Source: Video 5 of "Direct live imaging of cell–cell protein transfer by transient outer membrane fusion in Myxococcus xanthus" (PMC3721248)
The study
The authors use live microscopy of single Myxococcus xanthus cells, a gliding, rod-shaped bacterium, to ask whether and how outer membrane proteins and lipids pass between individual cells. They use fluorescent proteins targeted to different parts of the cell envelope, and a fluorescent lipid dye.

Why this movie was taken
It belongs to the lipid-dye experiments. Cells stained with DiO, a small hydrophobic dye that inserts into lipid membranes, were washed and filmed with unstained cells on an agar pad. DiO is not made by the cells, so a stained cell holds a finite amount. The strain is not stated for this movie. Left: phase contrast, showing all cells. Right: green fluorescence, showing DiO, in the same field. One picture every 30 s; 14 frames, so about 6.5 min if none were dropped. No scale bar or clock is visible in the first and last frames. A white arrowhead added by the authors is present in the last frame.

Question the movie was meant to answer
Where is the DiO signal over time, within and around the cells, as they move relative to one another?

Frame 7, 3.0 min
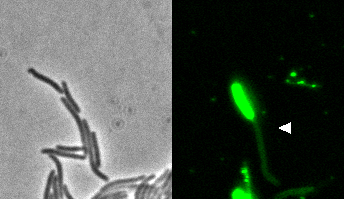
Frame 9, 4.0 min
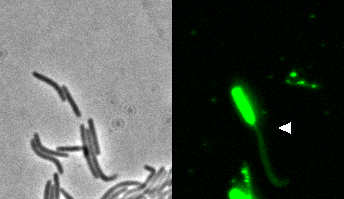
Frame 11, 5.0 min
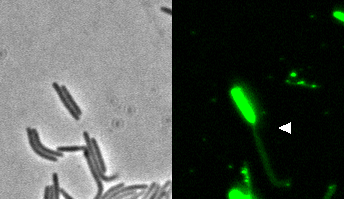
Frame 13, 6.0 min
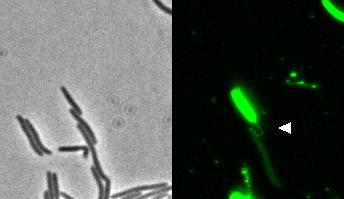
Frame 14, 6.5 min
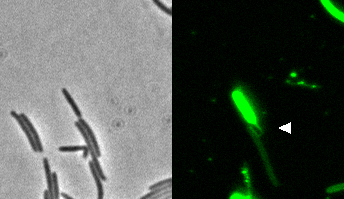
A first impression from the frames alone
A fine DiO line becomes a slack loop and stays put while another cell slides through. Seen: a narrow dye line spans a cell-free gap (best at 4.5 and 5.0 min). At 5.5 min it becomes a small closed outline with a dark centre beside the recipient's pole. The outline persists at 6.0 and 6.5 min while the passing cell moves on, and its donor-side arm is brighter at 6.5 min. Inference: a flexible membrane tether was drawn out between parting cells and pushed aside or draped over the passer. A plain fluid membrane tube usually pulls straight under tension, so a loop lasting at least a minute suggests slack (the two cells move slightly closer) or a stabilised tube. Alternatives are dye held locally on the passing cell's surface, or a deformed recipient pole.

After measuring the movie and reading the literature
A membrane thread bends around a passing bacterium
In one filmed event, a thin membrane thread joining two bacteria changes from a straight line to a curve around the edge of a third cell that pushes between them, and the curve keeps its place for about a minute while that cell glides on.

What could not be tested comes first: this is one event, filmed every 30 s, in projection, beside a saturated donor. Cause and mechanism are inferred.

When two Myxococcus cells that have shared outer membrane part, a thin tube can stay stretched between them. Here it is a straight line for three frames, its path equal to its end-to-end distance within error (15.0 against 14.6 px at frame 11). In frame 12 an unstained cell pushes its pole into the gap, and the line is replaced by a small outline with a dark centre, which lasts to the end of the movie.

The outline is real. Its paired-edge score is 16, 39 and 48 in the three frames, while 847 positions on other unstained cells near the same donor reach at most 7. It stays within about 1-2 px, whereas the passer's leading pole, level with the lower turn in frame 12, is some 16 and then 21 px further on.

The setting needs correcting. The green panel lies about 6 px lower and 2-3 px to the right of the phase panel. After alignment the outline is not in an empty gap: its dark centre is the passing cell, the right arm lies on that cell's outer flank, and the left arm lies at the recipient's border. The likely reading is a tube pushed aside and left running around or across the passer. Dye on the passer's own membrane fits poorly, because the rest of that cell is unstained.

The slack-or-stabilised-tube argument is weak. With glow subtracted, the left arm is no brighter than the recipient's body, so it may be the recipient's pole itself. The tube would then be only the right arm and the turn, about as long as before. The alternative, a 23-24 px hairpin that had lengthened, is possible but not supported. Nor does a bent tube need a special wall: the paper's own Figure 4-figure supplement 1 shows a kinked tube between two live cells with nothing crossing it, and its TEM images show folded tubes.

Bending among sliding cells is seen by eye in 1 of 3 other movies, Video 6; a loop left behind by a passing cell in none. The source paper reports the tube, and its figure of this event covers only the straight stage. Limited searches found no account of a tube bent around a third cell, but two relevant 2014 papers were not available. It is a small new case of known flexibility.

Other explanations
1. Dye held locally on the passer's own membrane (10%). For: it follows the flank. Against: arc stays as the cell moves on and the rest of the cell is unstained.
2. Donor glow refracted at the edge of a phase-dense cell (7%). For: saturated donor close by. Against: 847 control positions on unstained cells near the same donor score at most 7.0, loop 16-48. Not excluded: none had this same three-cell geometry.
3. Two tubes, or a branched tube (8%). For: branched M. xanthus tubes exist. Against: one line seen before, which could be an unresolved pair.
4. Outline formed by the recipient's pole plus other material, such as a deposited membrane fragment (5%). For: left arm is no brighter than recipient body. Against: arc appears exactly as the passer enters and joins donor glow.
The first reader's rival that the loop tracks the passing pole is refuted for frames 13-14; it coincides with that pole in frame 12 only.

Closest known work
PMC3721248 (opened, source; nearest): same tube, flexible by TEM, kinked between cells in Figure 4-figure supplement 1, bent in Video 6. Left as new: a live tube arcing around a third cell and staying while that cell leaves, one event.
PMC8455137 (opened, passages): M. xanthus outer membrane tubes by cryo-tomography, some branched; no live crossing event.
PMC12045341, PMC10433427, PMC3820747 (opened by keyword only; nothing on intercellular tubes).
PMC8687657 and PMC7532143 (abstracts only): Shewanella extension shape protein; Bacillus nanotubes from dying cells.
Remis et al. 2014 and Wei et al. 2014 (cited within PMC8455137) were not found or read, so absence in print is not established.

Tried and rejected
Unregistered overlay misplaced the loop. Registration on the saturated donor gave no useful maximum. A claim that the tube lengthened was dropped: it depends on the left arm being tube, and a check gives that arm no clear excess over recipient dye. Automatic Video 6 path ratios were unreliable: 0.98-1.11 in frames 8-13, 1.25 at 14, 1.94 at 15, 1.35 at 16, 1.68 at 17, with visible detours, so Video 6 is judged by eye. A first Video 6 script failed. Background boxes in a check included the arrowhead and were redone. Video 4 offsets drift to 5 px and jump to a neighbour cell at the lower end, so "nearly straight" is by eye. The donor-glow model over-subtracts on the left (residuals down to -24) and fails around the donor in frames 12-14, where the saturated rim sits unsubtracted; its residuals are approximate.

